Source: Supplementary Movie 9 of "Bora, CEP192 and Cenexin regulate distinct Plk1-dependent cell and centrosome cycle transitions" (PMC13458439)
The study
The authors work with cultured human hTERT-RPE1 cells and ask how different activators of the kinase Plk1 (Bora, Cep192, Cenexin) contribute to steps of the cell and centrosome cycles. They deplete proteins with siRNA and film living cells.

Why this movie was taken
It belongs to a set timing S and G2 phases after different depletions. These cells received siRNA against Cyclin A2, a known cell-cycle regulator used as a comparison condition; this film is the S-phase one. The cells carry endogenously tagged mRuby-PCNA, a replication protein, taken here to be the red nuclear signal. The authors read PCNA as diffuse and low in G1, punctate in S, and more uniform and brighter in G2. The methods also list SiR-tubulin (microtubules) and SPY505-DNA (DNA); no colour key is given, so what green and blue show is unsure. Single panel, one image every 10 min, clock in h:min from 00:00 to 11:30. Scale bar 5 µm.

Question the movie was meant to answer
How does the nuclear PCNA pattern change over time in a Cyclin A2-depleted cell, and how long does S phase last?

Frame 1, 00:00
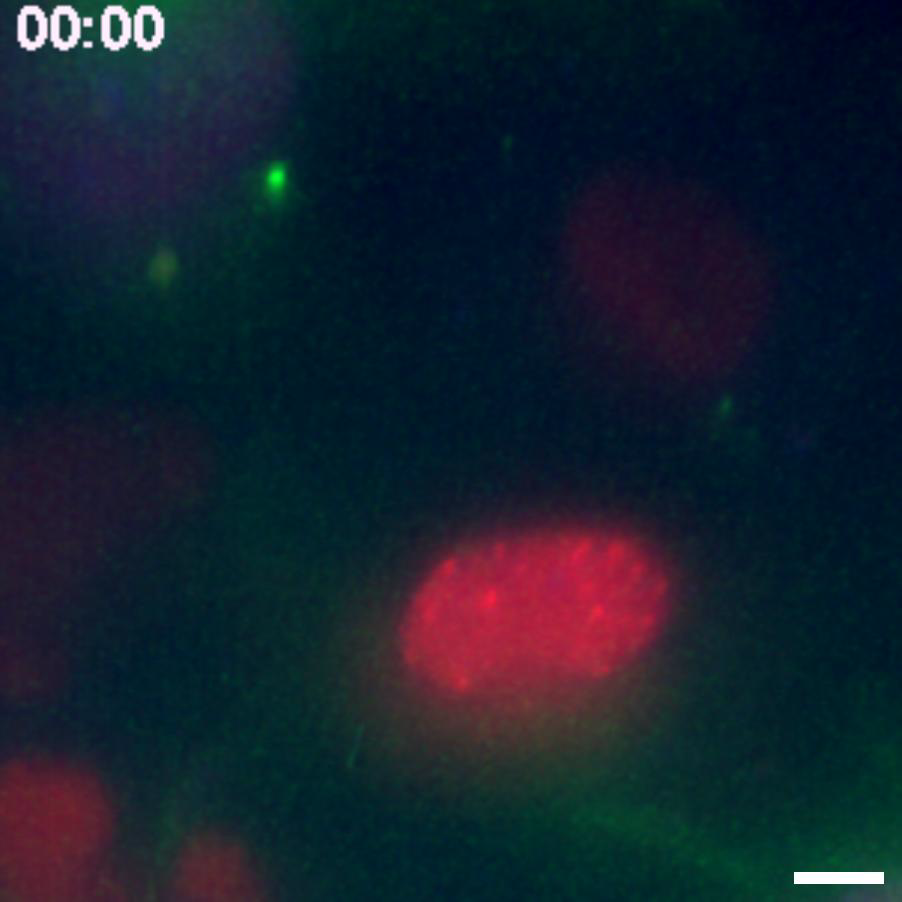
PCNA is the ring-shaped clamp that holds DNA polymerases on their template. Free PCNA diffuses through the nucleus, but once origins fire, clamps are loaded at clustered replication forks and appear as foci, so this endogenously tagged mRuby-PCNA reports replication without an added drug. Cyclin A2, mainly partnered with CDK2 and later CDK1, normally supports S-phase progression and entry into mitosis. Its depletion here tests how long the punctate state lasts when that activity is reduced; how much protein remains in this cell cannot be told from the image.

The brightest nucleus is already replicating: some two dozen small PCNA foci stand out over a strong nucleoplasmic pool, many along the nuclear edge and a few inside. In HeLa cells, small foci throughout the nucleus mark early S and foci along its edge mark late S (PMC3447815), so one optical view cannot stage this cell. S phase began before filming unless the clip was cut at its first foci. One patch of denser DNA inside this nucleus carries no extra PCNA yet; the dye is read as a DNA stain because it also marks mitotic chromosomes in the study's control film. A neighbour's faint, even PCNA fits G1 or quiescence, although defocus could also hide foci. The compact spots outside the nuclei may be centrosomal, but their marker is uncertain.

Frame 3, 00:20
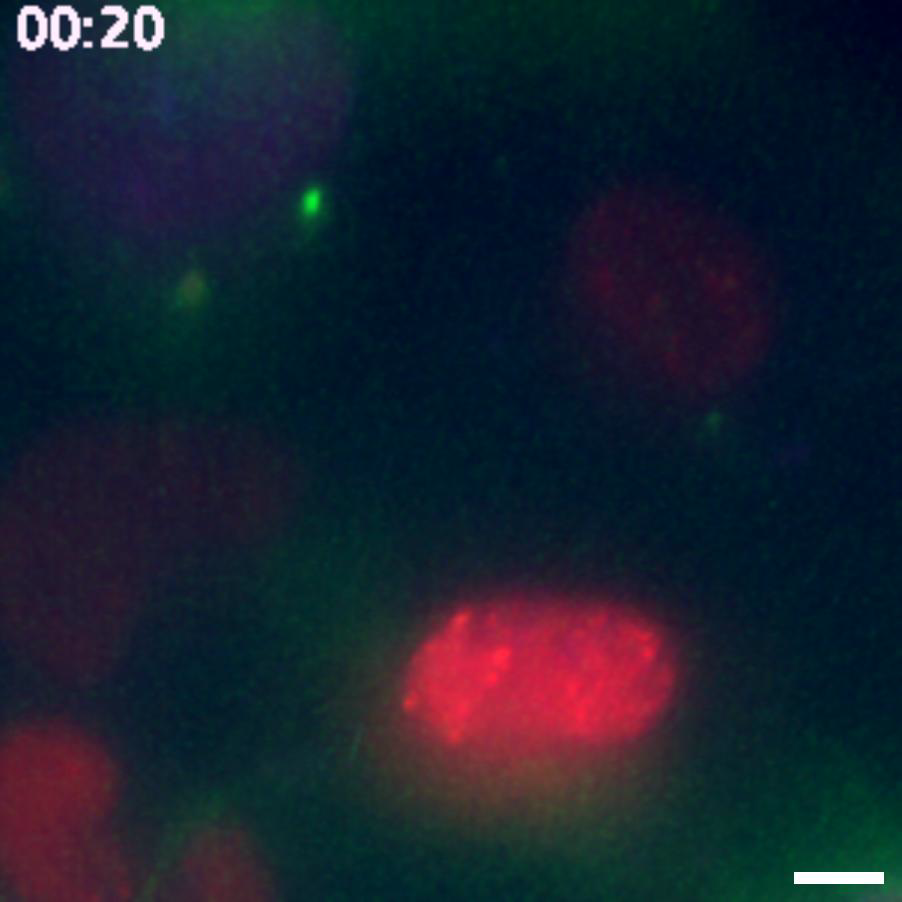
The neighbour with faint PCNA may be entering S phase. Its nucleus was even at 00:00 and 00:10, but now holds a handful of weak foci, as expected if its first origins have fired and RFC is loading PCNA clamps from a still small pool. That would favour late G1 passing into S. A focus change or repair patches could also give a few faint spots, and the earlier view was blurred, so the foci need to persist and multiply. If they do, this cell's S phase starts within the film and could be timed.

The bright cell is still replicating. Its foci appear rearranged, with larger clusters now inside and along the nuclear edge, but the nucleus has also turned by about 10–15°, shifted and come into sharper view within 20 min. Most of the apparent rearrangement is therefore probably a new view of the same domains, and exchange of clamps between domains cannot be shown from it. Its replication has clearly not stopped.

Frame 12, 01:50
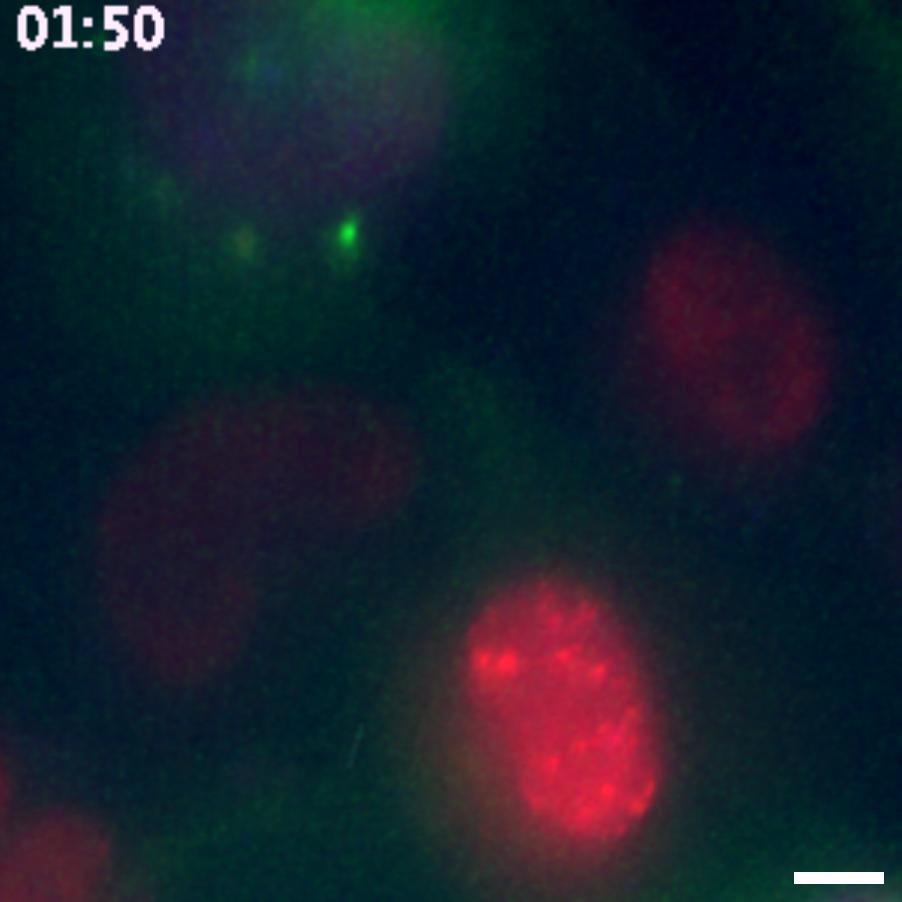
The bright cell is still copying DNA, and its nucleus has turned by roughly a quarter turn while doing so. Foci at the edge travelled round with the nuclear outline, so much of their rearrangement is rotation rather than replication moving between domains. In other cells, dynein pulling on the nuclear envelope along microtubules can turn nuclei, but the motor is not visible here. One large edge cluster can be followed from 00:40 and now appears as two adjacent foci, probably one chromatin block where successive forks keep PCNA loaded.

Replication also seems to be starting in the dense DNA patch. Its PCNA matched the nucleoplasm until 00:40, rose above it from about 00:50 and is now about 20% higher, although neighbouring foci could contribute. The number of foci has not fallen, and there is no drift toward the uniform G2 pattern.

The faint neighbour's PCNA has risen by about half and looks mottled, but its foci have not multiplied into a clear punctate pattern. Rising PCNA fits late G1 or very early S with foci too fine to resolve, although focus could contribute. Its S entry remains unconfirmed.

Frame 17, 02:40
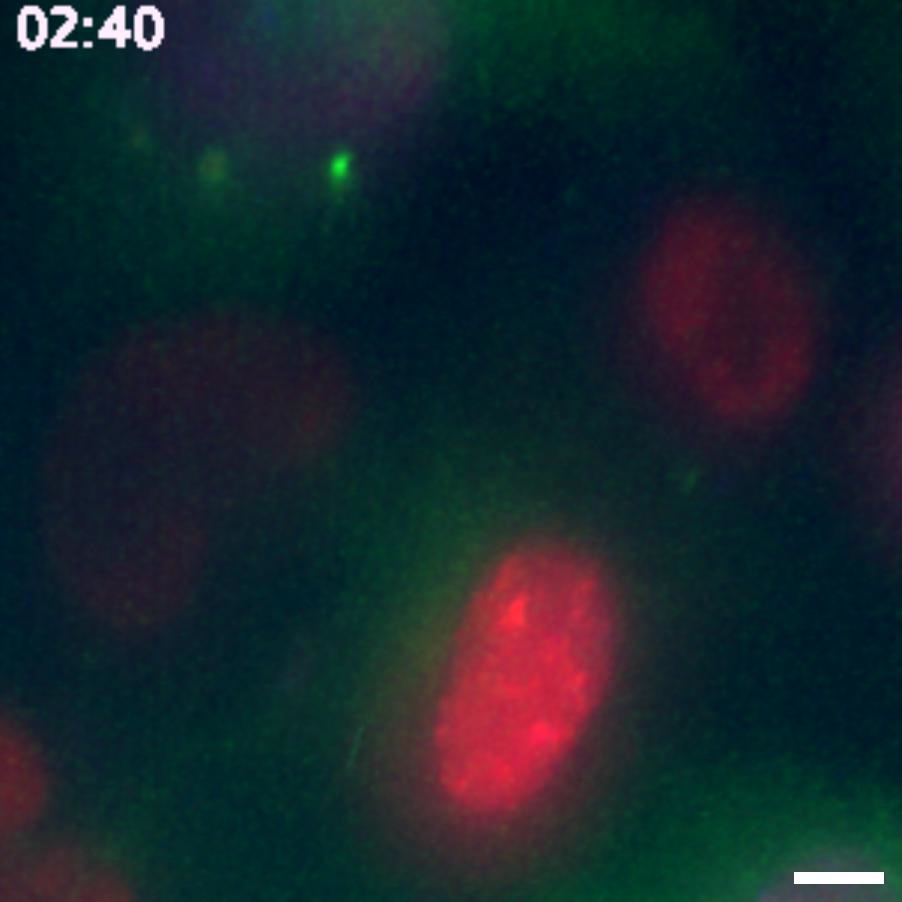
The bright cell is still in S phase and keeps most of its replication sites active. Its small PCNA foci are about as numerous as at 01:50, but stand out less, while a few broader clusters dominate. The nucleus kept turning and looks narrower and softer, so tilt or defocus, rather than clamps coming off, best explains the lower contrast. The twin foci dimmed by 02:10, and a cluster near one pole strengthened from 02:20; it may be the same domain in a new view or a newly active one.

Another cluster, near the nuclear edge in the other half, lies on the dense DNA patch, whose PCNA is now about a quarter above the nuclear level. Forks there are probably still multiplying. The nucleus has not moved toward the uniform G2 pattern.

The faint neighbour's PCNA stays far below the bright cell's, with a darker central region that is probably a nucleolus. Its few weak foci of 00:20 have not persisted as a punctate pattern, so S entry then looks doubtful; G1 fits better.

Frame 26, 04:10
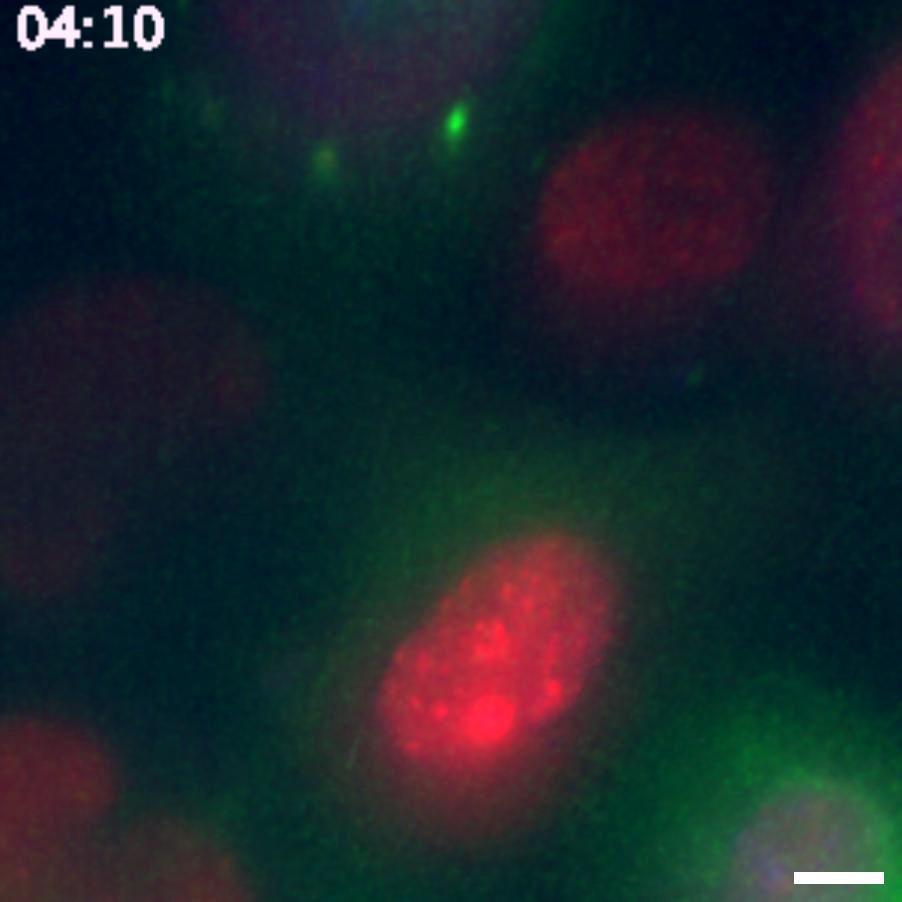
The bright cell is still in S phase, now at least 4 h 10 min after filming began, and is concentrating replication machinery on one large domain. A cluster near the nuclear edge at 02:40 became a compact, rounded body by 03:20–03:30 and kept growing, reaching roughly 2.5–3 µm by 04:10 and outshining every other focus. Its steady growth argues against a passing focus change. Many forks are probably firing together in one block, loading clamps across it.

The body sits on the patch of dense DNA visible since the start, so this is compact chromatin that existed before its PCNA built up. RPE1 cells are female, and in mouse myoblasts the inactive X replicates as one synchronous patch in mid S, lasting about 80 min (PMC11514477), which makes it the leading candidate; satellite heterochromatin is another, and neither label can tell them apart.

Meanwhile, the cluster near the opposite pole loosened and dimmed. Numerous small foci are clear again from 03:00, so the rest of the nucleus is still replicating too.

The faint neighbour's nucleus looks rounder. Its PCNA is finely mottled, about half again its 00:20 level, without clear foci; G1 still fits, though early S is not excluded.

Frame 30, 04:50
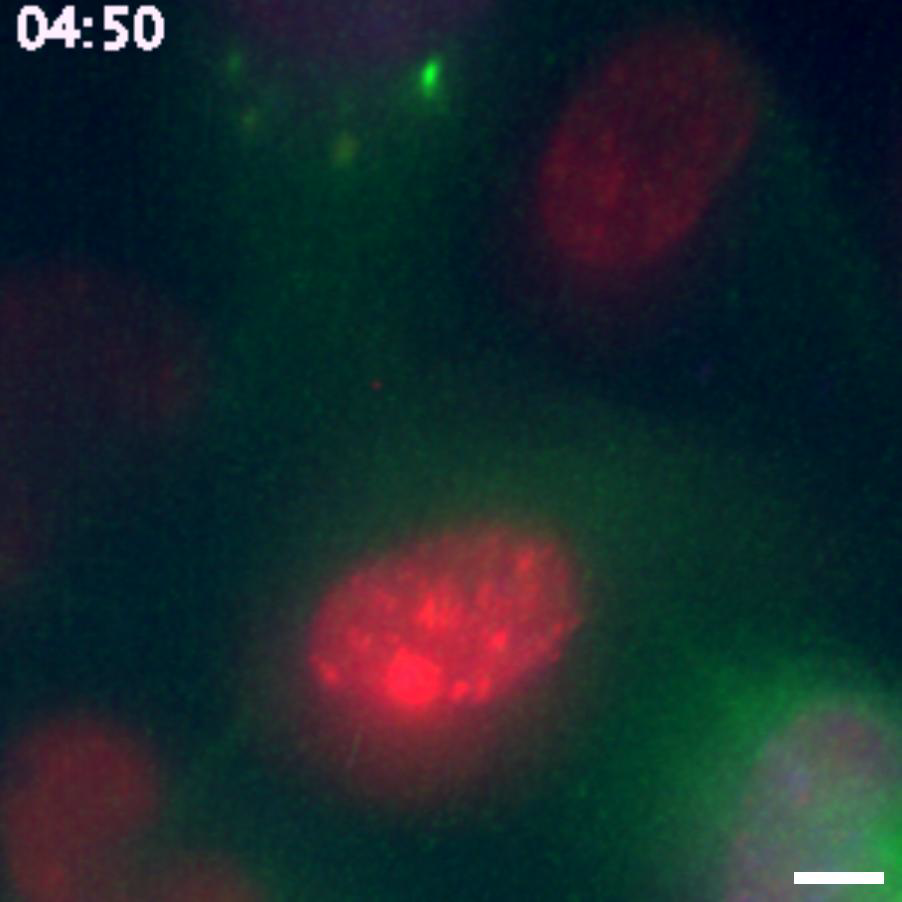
The bright cell is still in S phase, with one heavily loaded domain beside many ordinary ones. The large PCNA body persists as a compact mass about 3 µm across. It gained little after 04:20, suggesting that clamp loading and unloading there are approaching balance; because its brightness is at the ceiling of the display, further loading inside it could go unseen. Having lasted about 90 min since 03:20, it is more likely one long-lived block copied by many forks than a brief burst of firing.

Elsewhere, the number of foci has not fallen since 04:10. Some gather into clusters inside the nucleus and along the edge beside the large body, but small foci persist between them, so replication is not yet narrowing to a few domains. The nucleus turned by roughly 20–30°, carrying the body and its neighbouring clusters together, so their new positions do not mean that replication moved to new sites. No uniform G2 pattern has appeared.

The faint neighbour elongated and moved, but its PCNA remains low and mottled without a clear punctate pattern, so G1 still fits.

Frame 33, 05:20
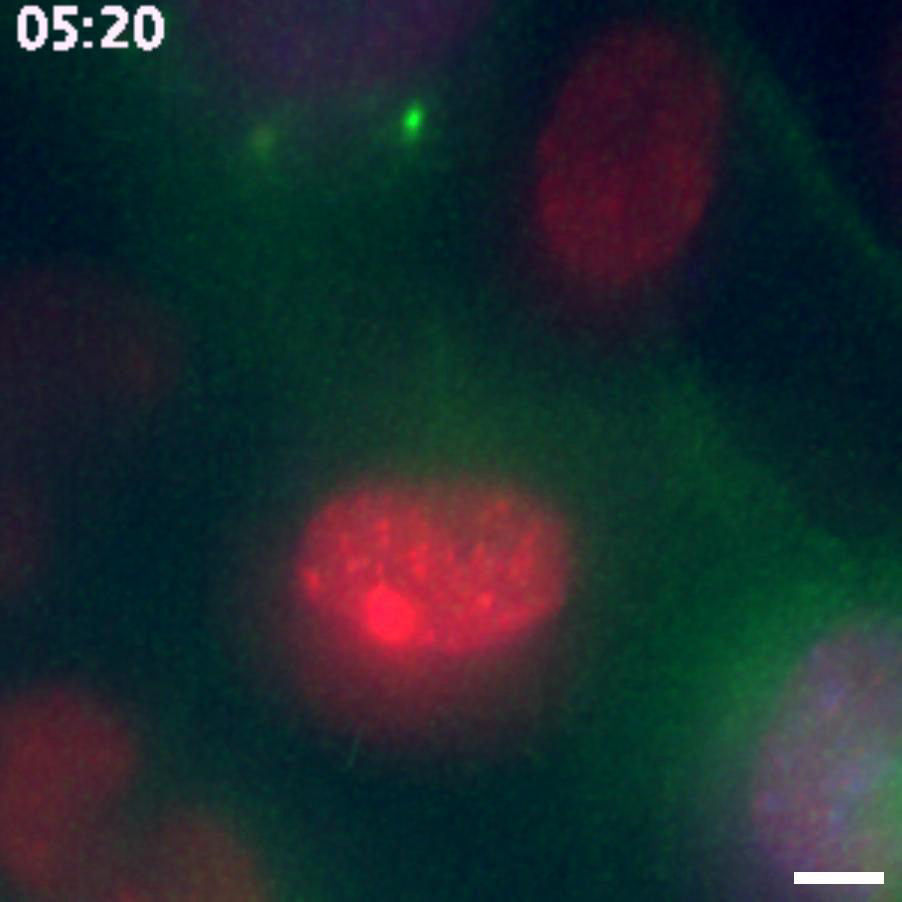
The bright cell is still in S phase at 05:20, and its replication sites are turning over at different rates. The large PCNA body is still about 3 µm across and is neither growing nor breaking up, so clamp loading and unloading there probably remain near balance, two hours after it became compact; its brightness is clipped, so its interior cannot be judged. By contrast, the two foci beside it on the nuclear edge faded within about 10 min and did not recover, and the central cluster loosened into small separate foci by 05:10. Those domains have probably finished or passed their forks to neighbouring chromatin, although a slight tilt could hide some of them. A focus at the opposite nuclear edge and one inside persist.

Small foci still stud much of the nucleus, so many domains remain active. A darker area, probably a nucleolus, now reaches the nuclear edge on the side away from the body, while the outline there stays smooth. No uniform G2 pattern has appeared, and the faint neighbour, with slowly rising but mottled PCNA, still fits G1 better than clear S phase.

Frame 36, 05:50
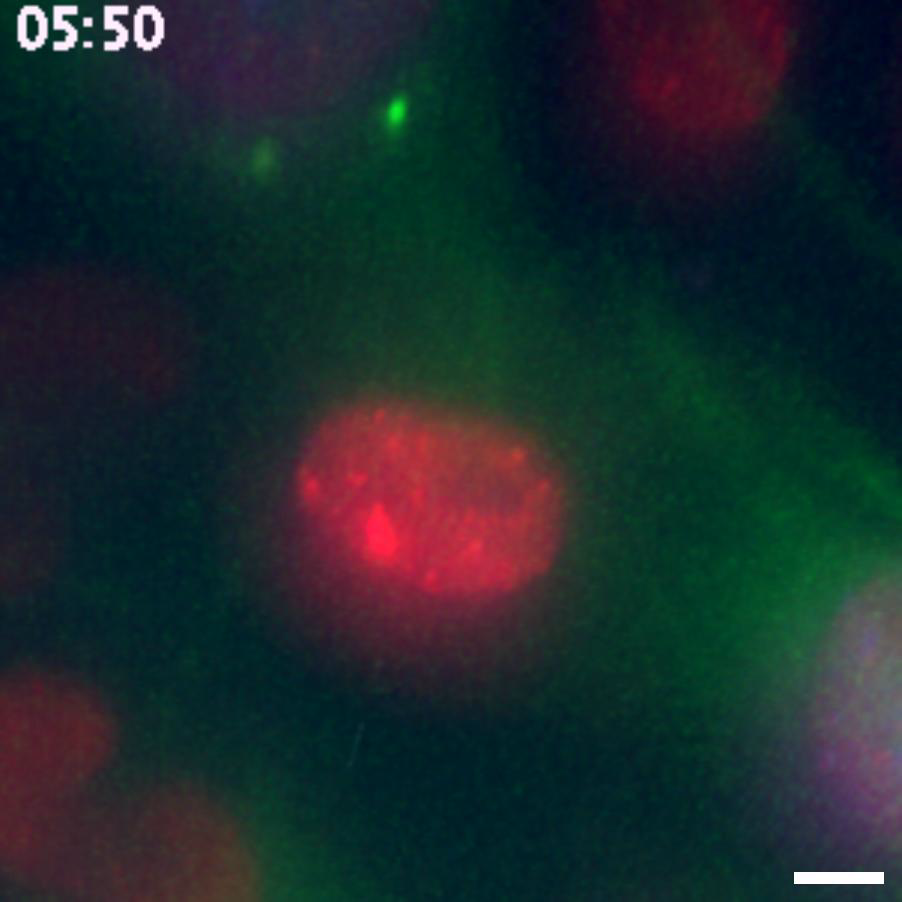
The bright cell has begun finishing its largest replication domain, with clamp unloading now outpacing loading there. The PCNA body narrows step by step, from a rounded mass about 3 µm across to a tapered one about 2 µm wide but still roughly 3 µm long, so the balance inferred at 05:20 has ended. The dense DNA beneath it is still there, so clamps are leaving the block rather than the block dispersing. Neighbouring forks have probably merged over part of it, releasing PCNA as ATAD5 complexes unload it, although neither is visible here.

Many small foci also fade into the nucleoplasmic pool, as expected when their domains finish. The focus on the near nuclear edge and one inside persist in similar positions relative to the body, so tilt alone is unlikely to explain its narrowing, though softer focus could hide fine foci. The dark area, probably a nucleolus, is now clear inside the nucleus. S phase continues, and uniform G2 PCNA has not yet appeared.

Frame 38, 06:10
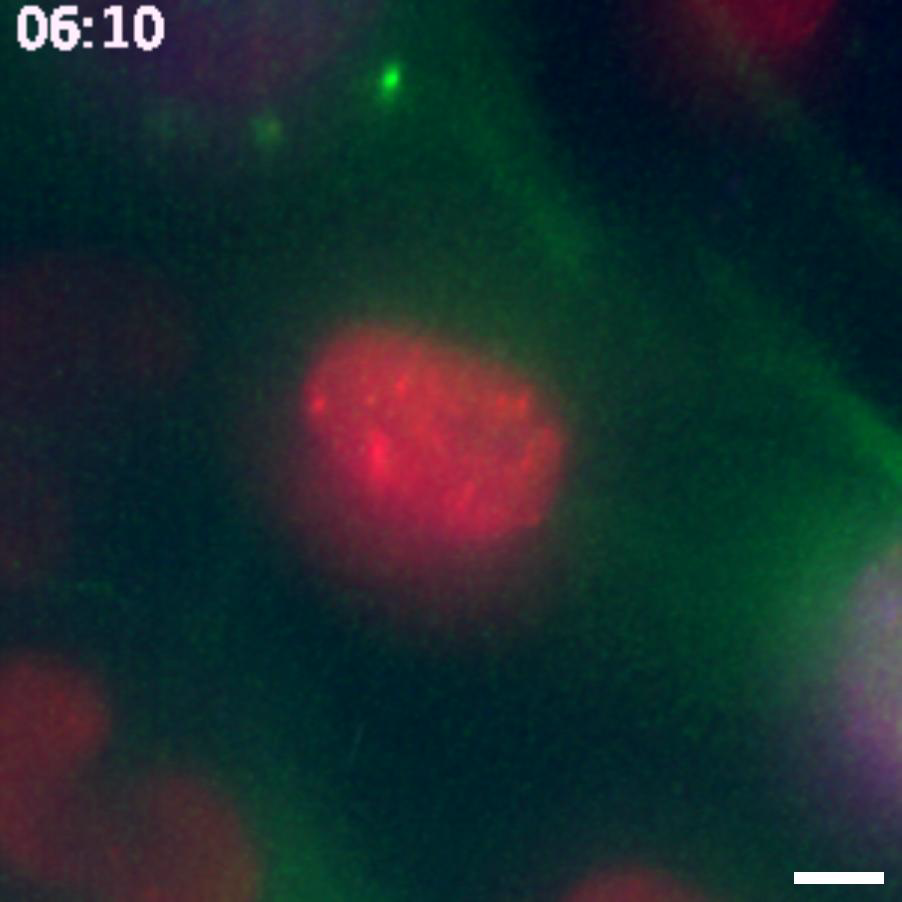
The bright cell is winding down replication in its largest domain. The PCNA body thins from about 2 µm wide to a streak nearer 1 µm across by 06:10, while staying close to 3 µm long, and its brightness falls, though it remains well above the nucleoplasm. A flat body merely turning edge-on should narrow without fading like this, so net clamp unloading is the better reading and strengthens the 05:50 interpretation, although slightly soft focus at 06:10 adds to the dimming. A mass that took well over an hour to build and plateau now covers about a quarter of its 05:20 area, as expected if many forks in one block merge at nearly the same time.

Other domains are still being copied: the near-edge focus remains compact, and a few foci persist beside the probable nucleolus at the opposite edge. About 20 foci remain, roughly half as many as at 05:20, so fewer sites are active, although softer focus may hide some. The nucleus also shifted and turned slightly. Replication is clearly past its peak, but far from the uniform G2 pattern. The faint neighbour, now partly out of view, cannot be staged further.

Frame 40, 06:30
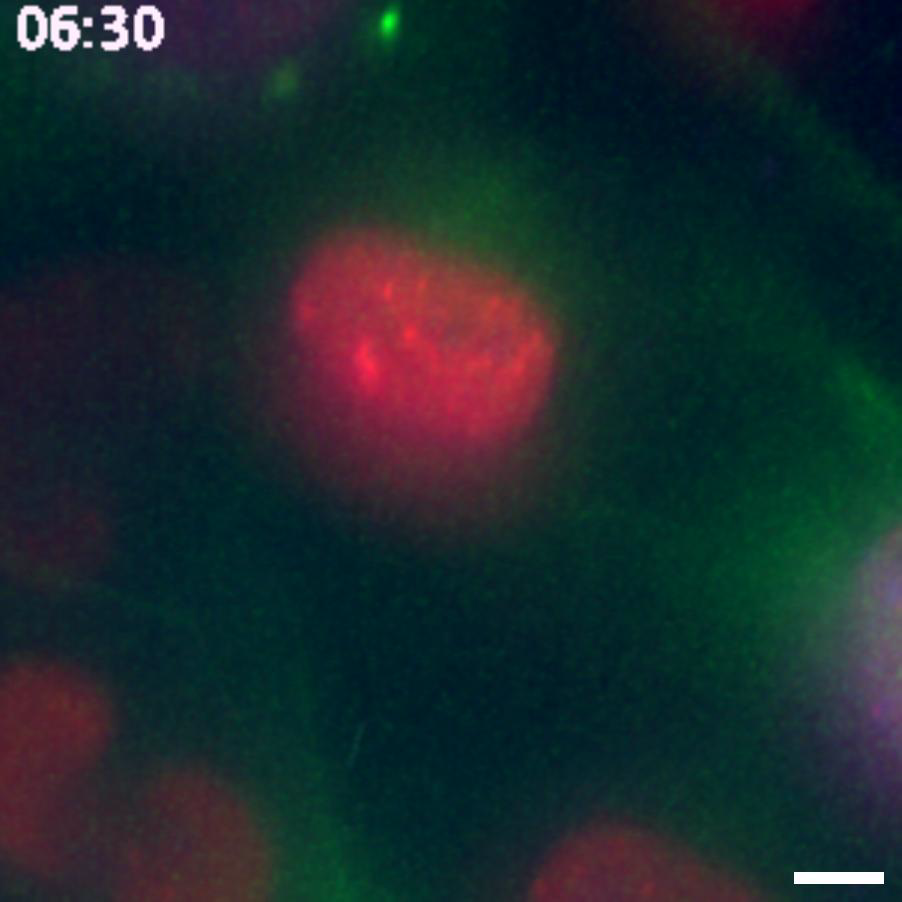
The bright cell is still in S phase, and its largest replication domain is finishing slowly. The PCNA body persists at 06:30 as a slightly irregular streak, roughly 2.5–3 µm long and just over 1 µm wide. Its brightness wavers with focus, but its narrowing has held, so most clamps have left while a remnant keeps its forks loaded.

The near-edge focus faded over both intervals, as expected if that domain finished, although tilt could also move it out of view. An interior focus between the body and the probable nucleolus became clear, and small foci line the nucleolar border and far nuclear edge. In HeLa cells perinucleolar chromatin is copied in mid S and the nuclear edge in late S (PMC3447815), so both kinds of domain seem to be active together here, in mid-to-late S.

The nucleus also travelled about 5 µm while some neighbours barely moved, showing real displacement, probably with cell migration. PCNA is not yet uniform.

